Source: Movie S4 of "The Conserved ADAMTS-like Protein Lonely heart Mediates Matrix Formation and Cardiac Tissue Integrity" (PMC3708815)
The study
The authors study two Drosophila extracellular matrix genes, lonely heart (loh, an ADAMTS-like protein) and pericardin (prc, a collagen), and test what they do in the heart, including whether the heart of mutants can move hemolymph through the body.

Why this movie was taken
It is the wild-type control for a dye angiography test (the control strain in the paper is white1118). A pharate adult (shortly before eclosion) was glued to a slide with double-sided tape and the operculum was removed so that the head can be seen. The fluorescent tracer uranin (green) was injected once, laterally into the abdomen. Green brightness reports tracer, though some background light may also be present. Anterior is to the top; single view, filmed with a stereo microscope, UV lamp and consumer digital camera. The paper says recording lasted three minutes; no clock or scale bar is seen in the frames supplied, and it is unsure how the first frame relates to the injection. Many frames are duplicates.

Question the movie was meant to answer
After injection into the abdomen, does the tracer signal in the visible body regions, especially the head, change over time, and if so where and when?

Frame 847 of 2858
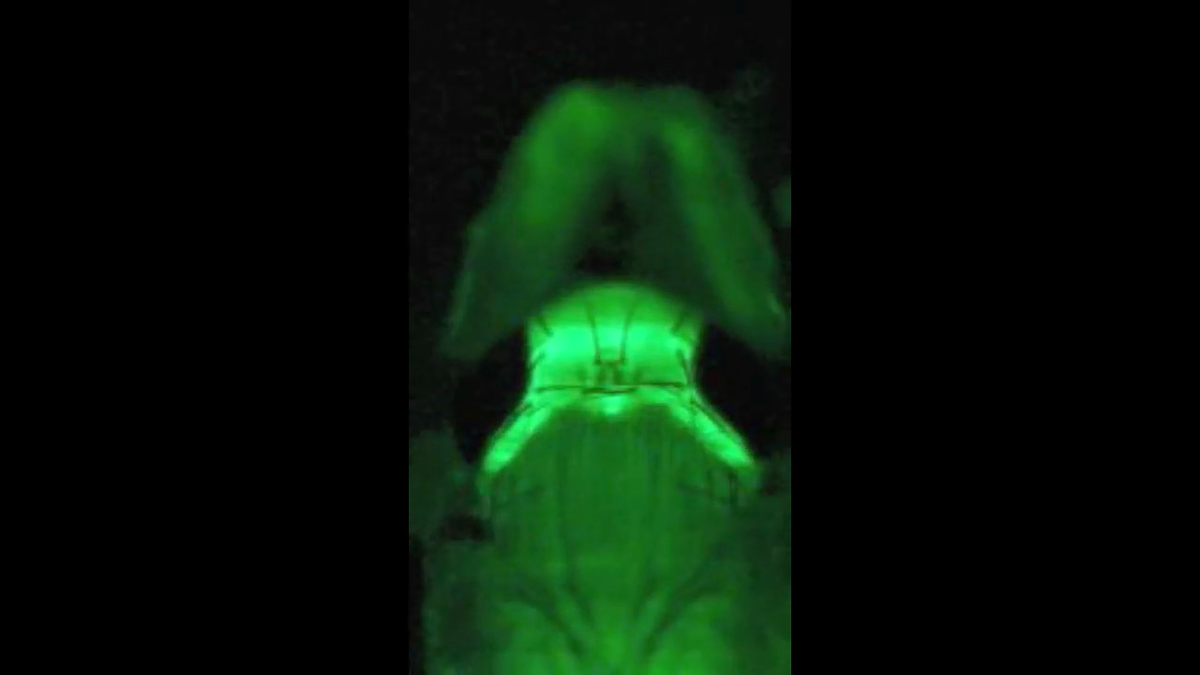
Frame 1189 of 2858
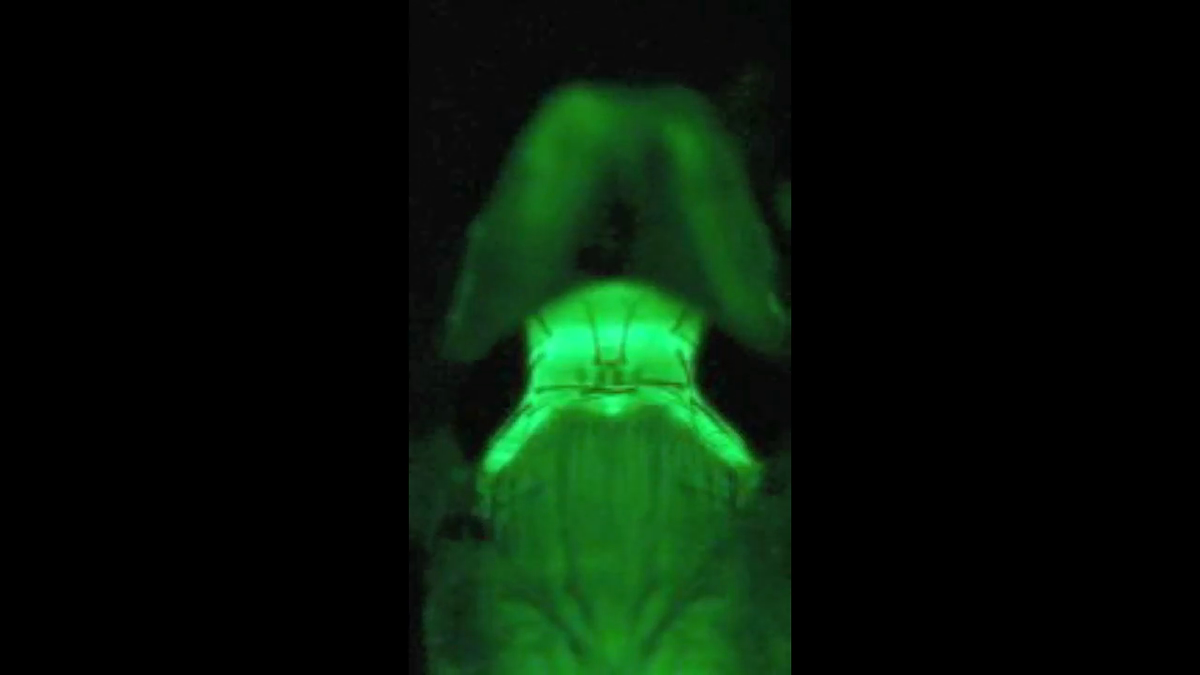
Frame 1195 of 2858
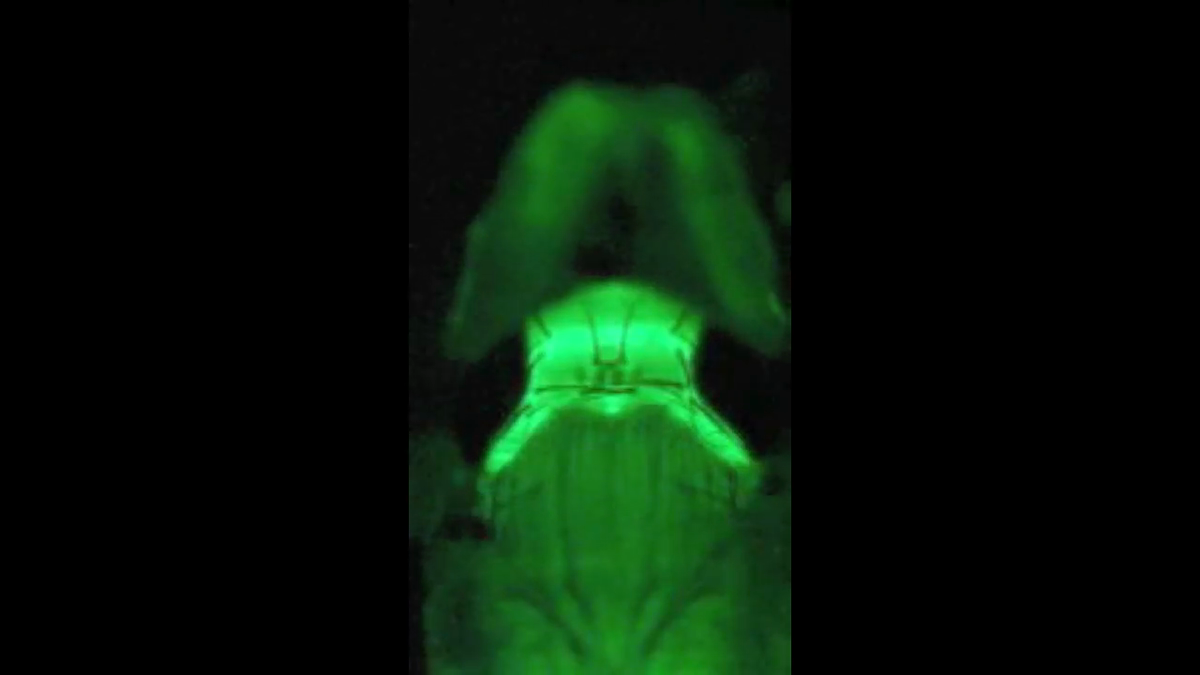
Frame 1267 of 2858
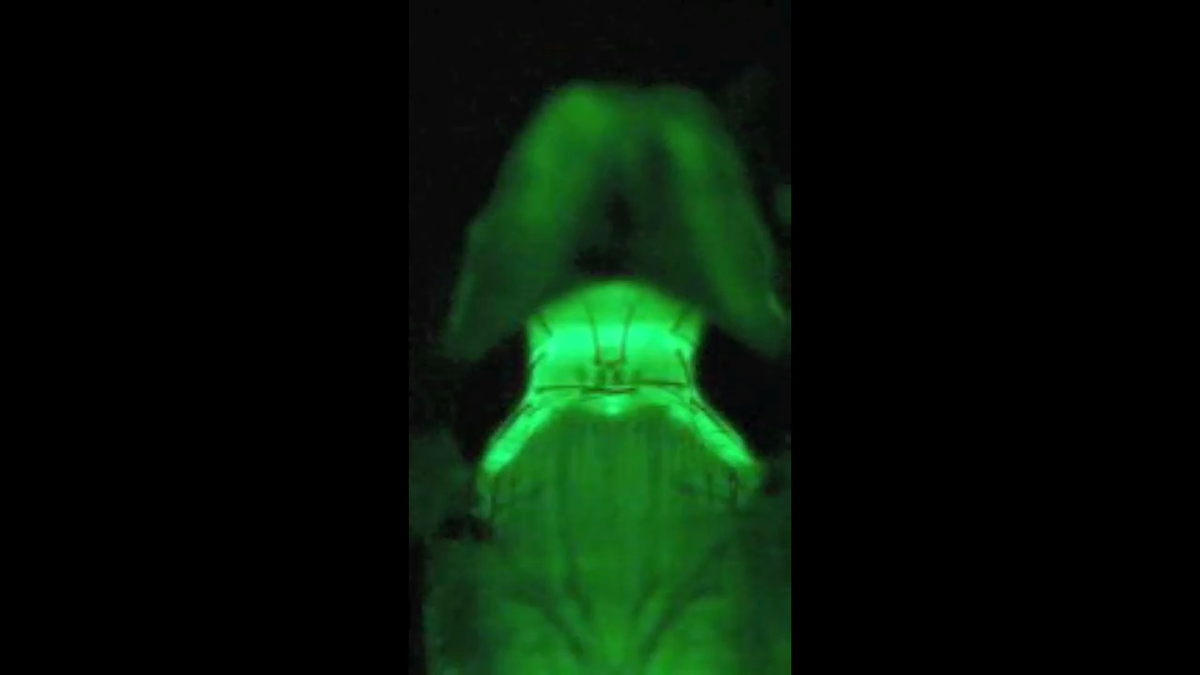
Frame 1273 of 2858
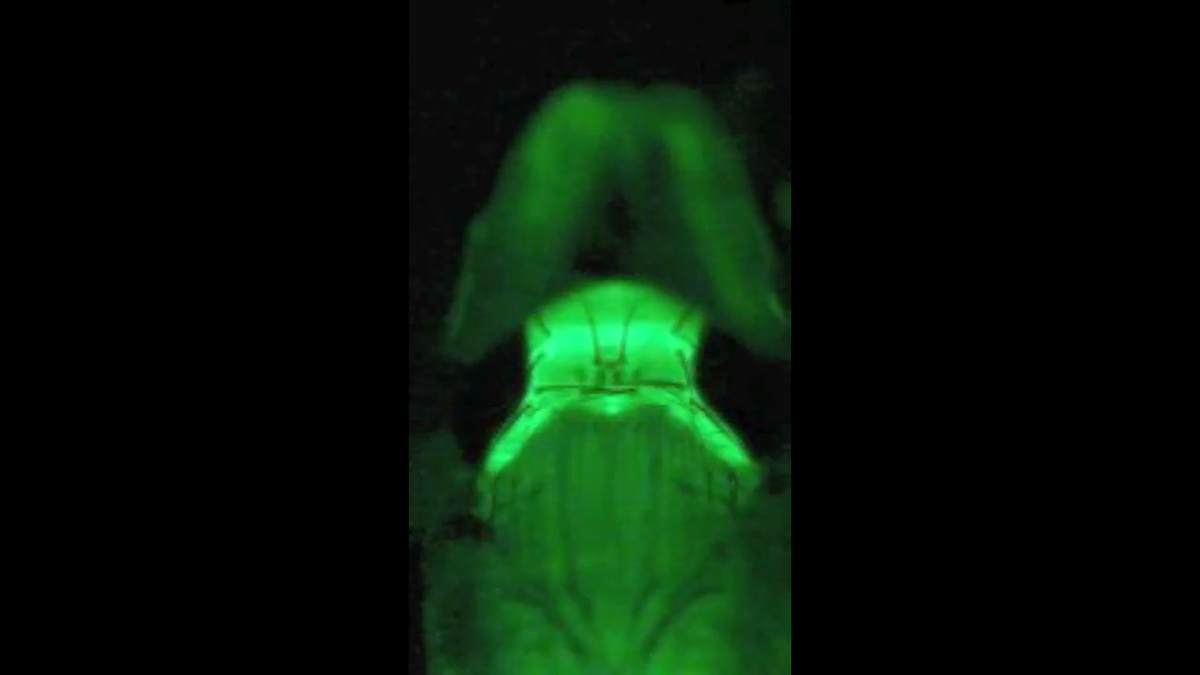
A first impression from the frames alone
Forward delivery comes in bouts separated by long silent pauses. Seen: midline thoracic glows come in groups, with pauses of about 10 to 23 s between groups if three minutes span the movie. During early pauses the rims and back of the head drift down, and they recover when glows return. Established: the adult fly heart alternates forward and backward beating. Inference: the head gets tracer only in forward phases, and the silent phases are backward beating or rest. If so, this control movie records cardiac phase switching in an intact pharate adult, a readout beyond simple arrival of dye that could be compared in loh and prc mutants.

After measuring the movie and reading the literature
Dye reaches the fly head in bursts
In one normal fly about to emerge, dye flashed along the middle of the thorax in groups separated by silent gaps of roughly 6 to 22 seconds (if the file spans three minutes), and the head brightened across seven of nine groups, as expected if the heart pumps forward only part of the time.

What cannot be tested comes first. The abdominal heart is out of frame, no other dye movie is supplied, and posterior-to-anterior lag in the thorax peaks at zero. The heart's direction of beating is therefore unproven, and everything below concerns one fly.

The first reader saw midline thoracic glows in groups with long silences. The pixels support this. After frame 480 the midline has 33 brief peaks where control regions have 0 and 1. They fall into nine groups, of which the last two are weak single peaks. In pauses the midline varies no more than a control region; in strong bouts it varies up to about twenty times more. Intervals are more clustered than chance (p=0.001-0.004), although the longest gap is unusual only before frame 1745 and not over the whole movie. Peaks are not locked to the 90-frame codec refresh. Gaps are 6-22 s if the file lasts three minutes, which no clock confirms.

The glows are tied to delivery. The mid head brightens across seven of nine bouts and falls or stays flat in eight of eight pauses. Against strict confinement, the head top brightens in five of eight pauses; the two largest rises coincide with head movement, and dye already in the head may spread. The dimming of rims and back of the head in the two long early pauses also coincides with head movement, so it is not good evidence of dye being withdrawn.

The best explanation is that boluses pass through the aorta during forward-beating phases. Midline position, the neck spot and an unmoving thorax at glows favour it, as does the known alternation of forward and backward epochs in intact adult flies. Midline dye falls in seven of eight pauses, but simple washout would do the same. Rest during pauses is the main rival. Unseen abdominal squeezing remains possible, since mosquito abdominal bursts accompany forward phases.

The source paper treats the assay as accumulation. Figure 3 has forward arrows and four time points, and the text does not discuss bouts or reversal. A mosquito study notes that retrograde flow was not visualized there, and tests whether the same two genes affect beat direction.

The finding is real in this movie and unreported in the source, but probably a dye-based sighting of known fly heart behaviour. If it holds in more animals, end-point head brightness mixes pump strength with time spent pumping forward.

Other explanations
1. The heart simply rests between bouts (injection, light, handling, stage). For: nothing pulsates in the visible thorax in pauses; pauses are noted in a Drosophila heart recording paper. Against: reversal is shown in intact adult flies. Cannot be separated here. About 25%.
2. Abdominal or body-wall squeezing pushes dye forward. For: abdomen unseen; mosquito ventral abdominal contractions come in bursts during forward phases. Against: the thorax does not move at glows, and 18 of 20 head jumps fall outside bouts (bouts are 26% of the time; jumps cluster in about three episodes, so not 20 independent events). About 15%.
3. Codec refresh, exposure or duplicated frames. Against: glows not locked to the 90-frame refresh, control regions flat. Under 2%.
4. Continuous forward beating hidden by dye mixing. For: weak contrast in the last third; longest gap not significant over the whole movie; head top brightens in 5 of 8 pauses. Against: glows return after noise-floor silences. About 7%.
5. Early head and rim dimming as dye withdrawal: not supported, head movement coincides.

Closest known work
Nearest: PMC5362267 (passages opened): intact unanesthetized adult Drosophila, heart wall movies segmented into anterograde and retrograde epochs with 'periodic reversal in the direction of heartbeat peristalsis'. Same behaviour; differs in adult stage and in wall motion rather than dye. What is left as new: dye delivery in bouts to thorax and head in a pharate adult, in one animal, with direction unproven.
PMC13542457 (opened): pericardin and lonely heart knockdown shifts beat direction in infected mosquitoes, not in uninfected ones; says retrograde flow 'was not visualized' in the 2013 fly study. It takes up the proposed gene comparison in another insect.
PMC2944847 (passages): mosquito forward phases 3.96 s, backward 2.30 s; abdominal bursts tied to forward phases.
PMC6121077 (passages): mosquito heart alternates; head outflow in forward phases.
PMC4989149 (passages): pauses in Drosophila heart recordings.
Wasserthal 2007 and Dulcis & Levine 2005: seen only as cited titles, not opened; both titles name reversal or retrograde contractions in Drosophila.

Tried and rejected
Keyframe origin. Exposure or lamp flicker. Thorax motion at glows. Travel direction: unresolved, lag 0. Head dimming as dye return: confounded by movement. Longest-gap test over the whole movie: not significant. Strict confinement of head filling to bouts: not upheld, head top rises in 5 of 8 pauses. Alternation of body movement and pumping: 18 of 20 head jumps outside bouts, but about three episodes, so no claim. Beat rate within bouts: not claimed, sampling every fifth frame may alias. Movie S1 as control: continuous beating but not comparable.

